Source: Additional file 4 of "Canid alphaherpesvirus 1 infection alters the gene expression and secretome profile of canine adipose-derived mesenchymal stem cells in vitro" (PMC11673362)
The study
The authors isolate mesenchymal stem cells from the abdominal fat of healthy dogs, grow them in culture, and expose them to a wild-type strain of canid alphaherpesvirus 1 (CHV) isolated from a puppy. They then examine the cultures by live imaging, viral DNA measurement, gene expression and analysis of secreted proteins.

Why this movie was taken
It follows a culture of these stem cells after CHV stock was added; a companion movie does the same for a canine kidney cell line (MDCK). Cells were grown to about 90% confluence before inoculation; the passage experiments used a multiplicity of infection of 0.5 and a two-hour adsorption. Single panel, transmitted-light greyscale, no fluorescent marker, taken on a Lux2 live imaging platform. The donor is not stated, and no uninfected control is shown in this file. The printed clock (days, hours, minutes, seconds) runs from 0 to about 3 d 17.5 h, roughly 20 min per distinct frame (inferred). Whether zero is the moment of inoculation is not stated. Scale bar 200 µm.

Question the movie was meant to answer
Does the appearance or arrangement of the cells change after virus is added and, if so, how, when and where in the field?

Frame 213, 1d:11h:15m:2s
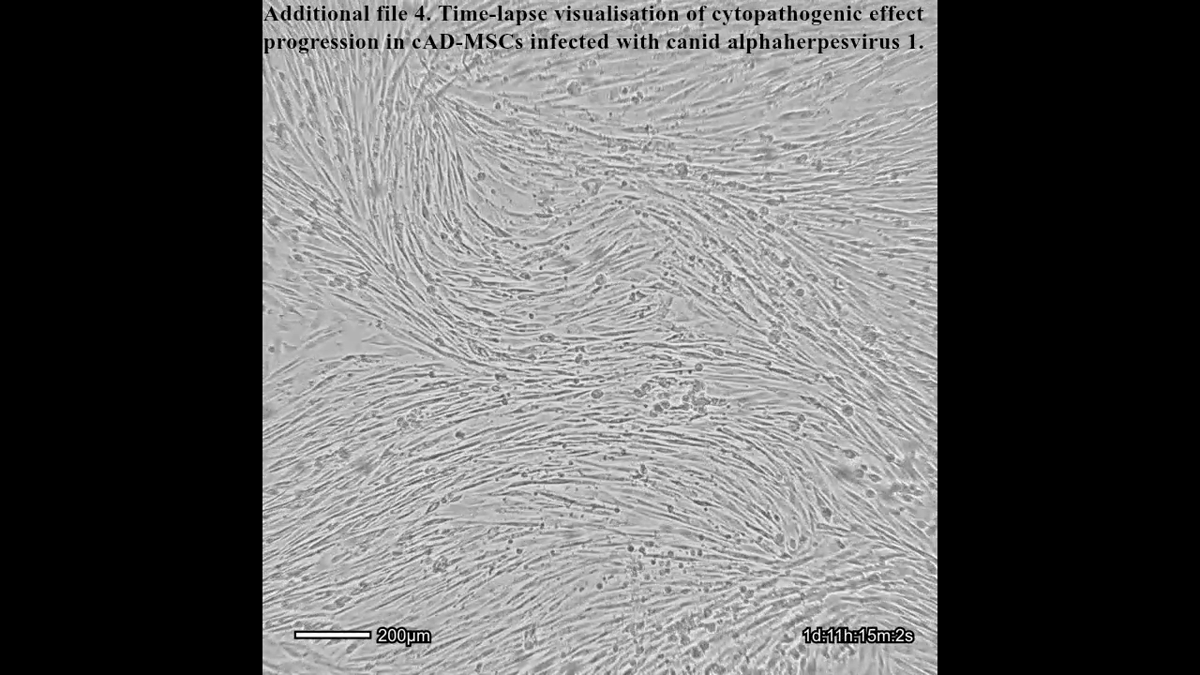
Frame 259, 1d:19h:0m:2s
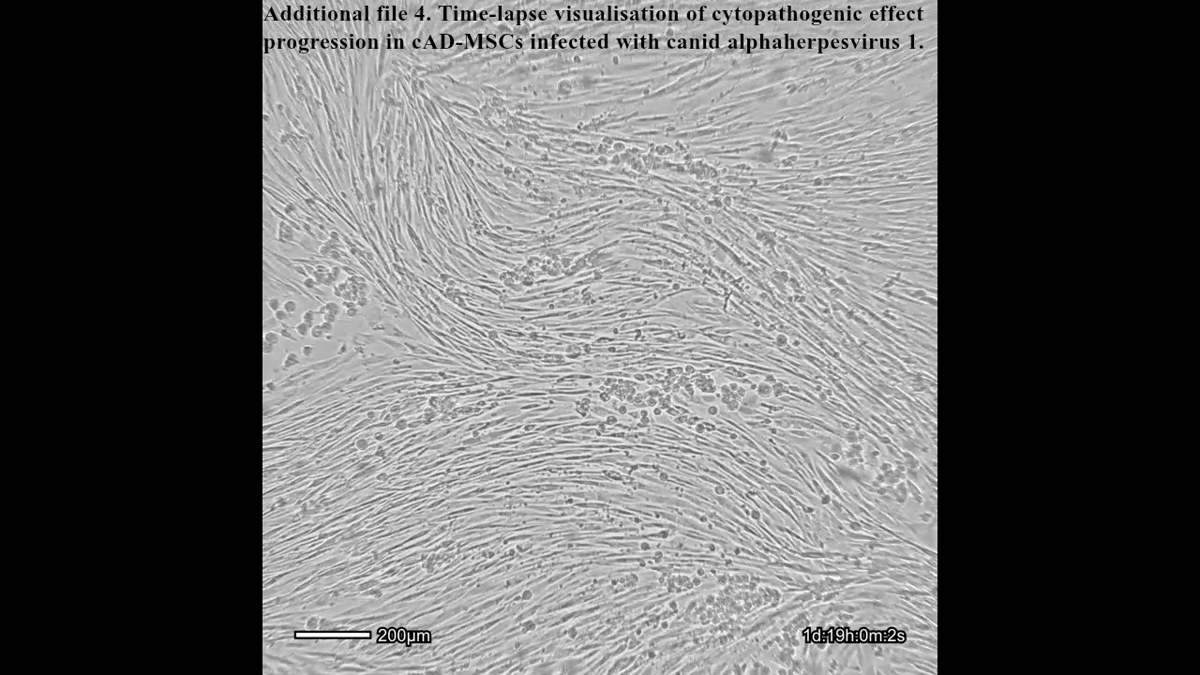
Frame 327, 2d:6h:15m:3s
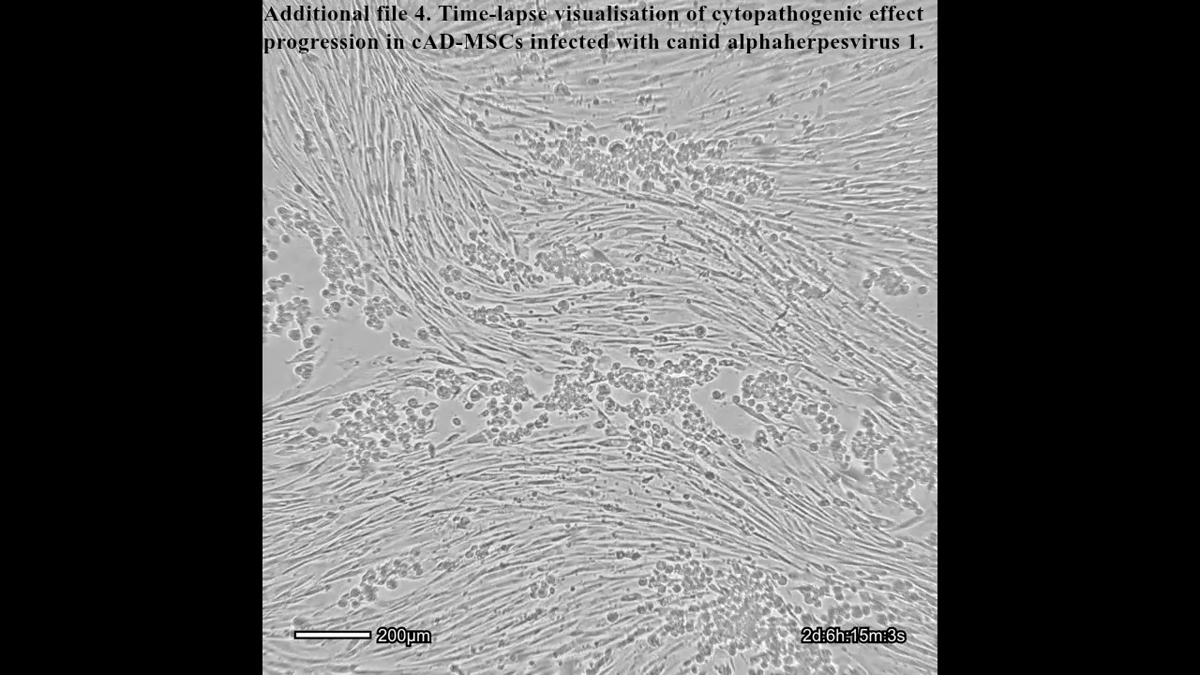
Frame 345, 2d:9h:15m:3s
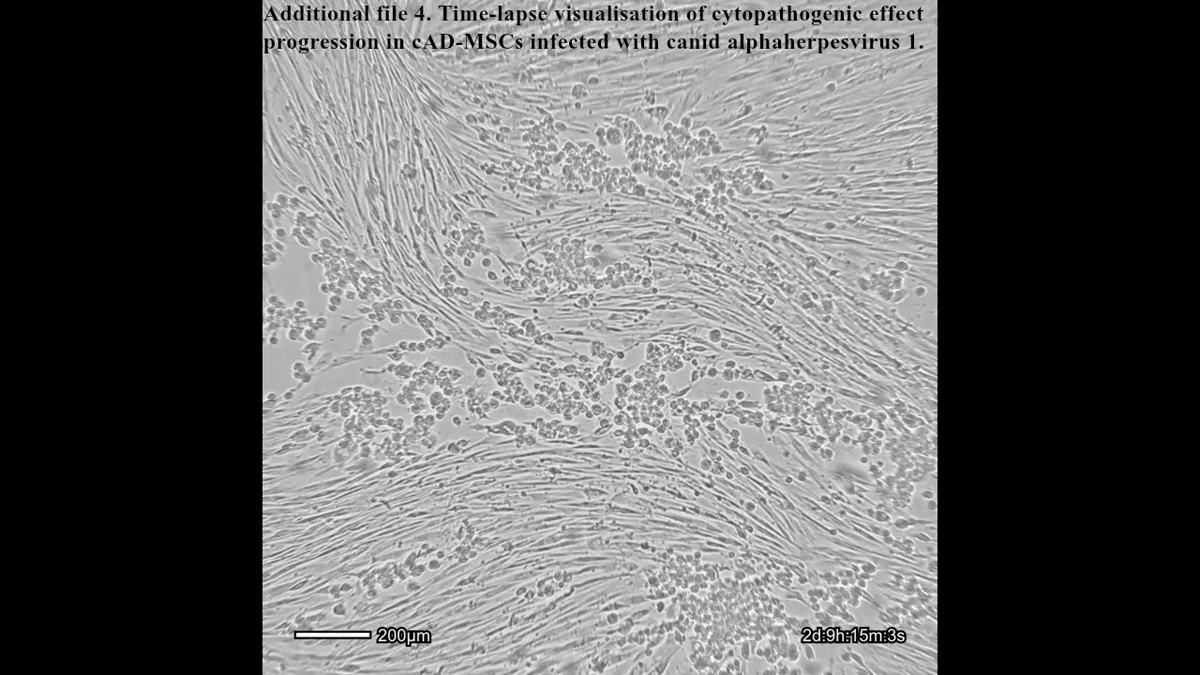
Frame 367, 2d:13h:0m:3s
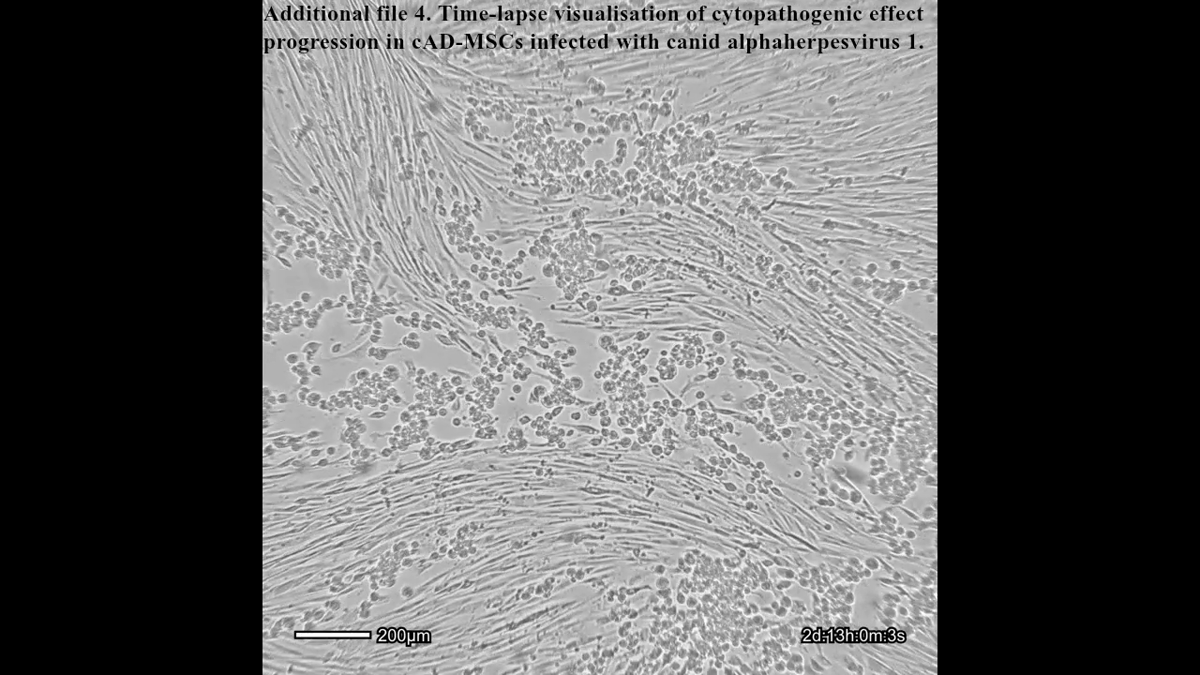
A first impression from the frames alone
Rounding foci start mainly at seams and defects of the aligned sheet, not inside coherent bundles. Seen: the mid-sheet band forms along the line where the upper streams touch the lower arc, running between the left-hand three-stream gap and the right-edge junction. The lower-right focus begins near a fan-like convergence. The cores of the straightest bundles (lower arc, upper-left stream, upper-right sheet) are the last left. Known: in other aligned cell layers, orientation defects concentrate stress and can promote cell extrusion or death. Inference: sheet topology may set where infection starts or where infected cells first let go, through receptor exposure at free edges, thinner layers, stress, or collection of loose virus and cells. The notes treat alignment as steering spread but do not test defects as starting sites.

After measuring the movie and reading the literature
Virus foci do not clearly favour seams
In one swirling sheet of dog fat stem cells given a herpesvirus, only two or three of the seven main clusters of rounded cells began beside poorly aligned cells, no more than chance would reliably give, and at least two, including the earliest, began among parallel cells.

The needed replicate is missing: this is one field with seven main foci, no infection label and no second stem-cell movie. Within that limit, the proposal that rounding starts mainly at seams of the aligned sheet, not inside bundles, is not supported, and a weaker preference cannot be excluded.

The movie shows a swirling sheet of canine fat stem cells breaking down after herpesvirus addition. I trained a pixel classifier on rounded and spindle-shaped areas and mapped when each place became lastingly rounded. The stage is stable after frame 9. The earliest focus traces back to one or two rounded cells at frames 93-123, among parallel cells. Another begins inside the lower arc. Both lie in the mid-sheet band that later looks like a seam. At lower right the focus starts some 130-200 um from the fan-shaped convergence, whose core is still intact at frame 261. The left focus does fit the proposal by eye: it borders a sparse triangle.

Three of seven foci lie within 30 um of the least-ordered cells at frames 62-93, where chance predicts 1.4-1.9; two or three do so at frames 108-145 (P 0.14-0.47). Order at the scale of a seam is below the median at three of seven. Bending and mean order are also unremarkable. Some results lean the other way: one defect-distance test at P = 0.046, one early order-onset correlation at P = 0.01, 8 of 36 permissive detector results at or below 0.05, and later rounding in the best-aligned third. These are uncorrected. The test would catch a strict rule (power 1.0) but only about half the time a 50% preference.

Growth is better predicted: the early patch lies within 15 degrees of the local cell axis in five of seven foci (four of seven with the earlier map), against about 1.6 expected (P 0.007 and 0.036). This steering was already in the first reader's notes. Scattered starts followed by growth along the cells is my preferred account, about 60% likely. Infection site, seeding and mechanism are untested.

The MDCK movie has too little alignment to test the idea. The paper reports focal rounding and clustering (Fig. 2) and I found nothing on starting sites. Defect-linked apoptosis and extrusion are known elsewhere (PMC12247727; PMC10112887), so the idea is reasonable, but many fields with a reporter virus would be needed.

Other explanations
1) Modest seam or low-order bias in where rounding starts. For: 3/7 (B, E, F) at low order at f62-93 and D beside the gap by eye; nominal tests; later rounding in the best-aligned third. Against: counts within chance (P 0.14-0.47); A and G. About 25%.
2) Thin areas or free edges favour rounding or its visibility. For: D. Against: image contrast, a crude density proxy, does not differ at foci before CPE (P 0.53-0.86, f62-145). About 10%, overlaps 1.
3) Defect stress causes extrusion. For: simulations and experiments in other sheets; one defect-distance P of 0.046. Against: the clearest +/-1/2 pair is not a birthplace; detected defects fall from 14 at f9-31 to 2 at f150-185. Stress was not measured. About 5%.
4) Detection: rounding may be easier to score among disordered cells; this would inflate the claimed bias. Not tested.
5) Settled loose cells or debris seed foci. Not testable without a label.

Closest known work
Nearest opened: PMC12247727 (passages): glioma cultures, caspase-3 signal about 30% higher at -1/2 defects and about 33% lower at +1/2 heads, against random sites. Same kind of test; no virus.
PMC10112887 (passages): simulations in which extrusion lies closer to half-integer defects than random points, citing experiments in epithelia. Same test; no virus, no spindle cells.
PMC11673362 (source, opened): same movie and focal rounding; no location analysis.
PMC10912784 (abstract only): cells at colony edges respond more to interferon; not orientation seams.
PMC3428312 (abstract only): Marek's disease virus cell-to-cell spread and actin; no seams.
Left as new: only the untested possibility of a modest bias for viral rounding; six searches found no such test.

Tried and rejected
Order maps from f150-185 (distance P = 0.011) set aside as circular: focus A's rounded cells already lower local order. Frames before f9 dropped because the view changes. Scale bar and clock masked; the f9 'birth' and some lower-border points are text artefacts. My earlier '8 of 11 patches within 15 degrees' counted parts of one band more than once; replaced by 7 separate foci with a random-place null. 12-focus lists used only for robustness. P values are uncorrected over many correlated tests. MDCK not scored with the stem-cell classifier: different cell shape.

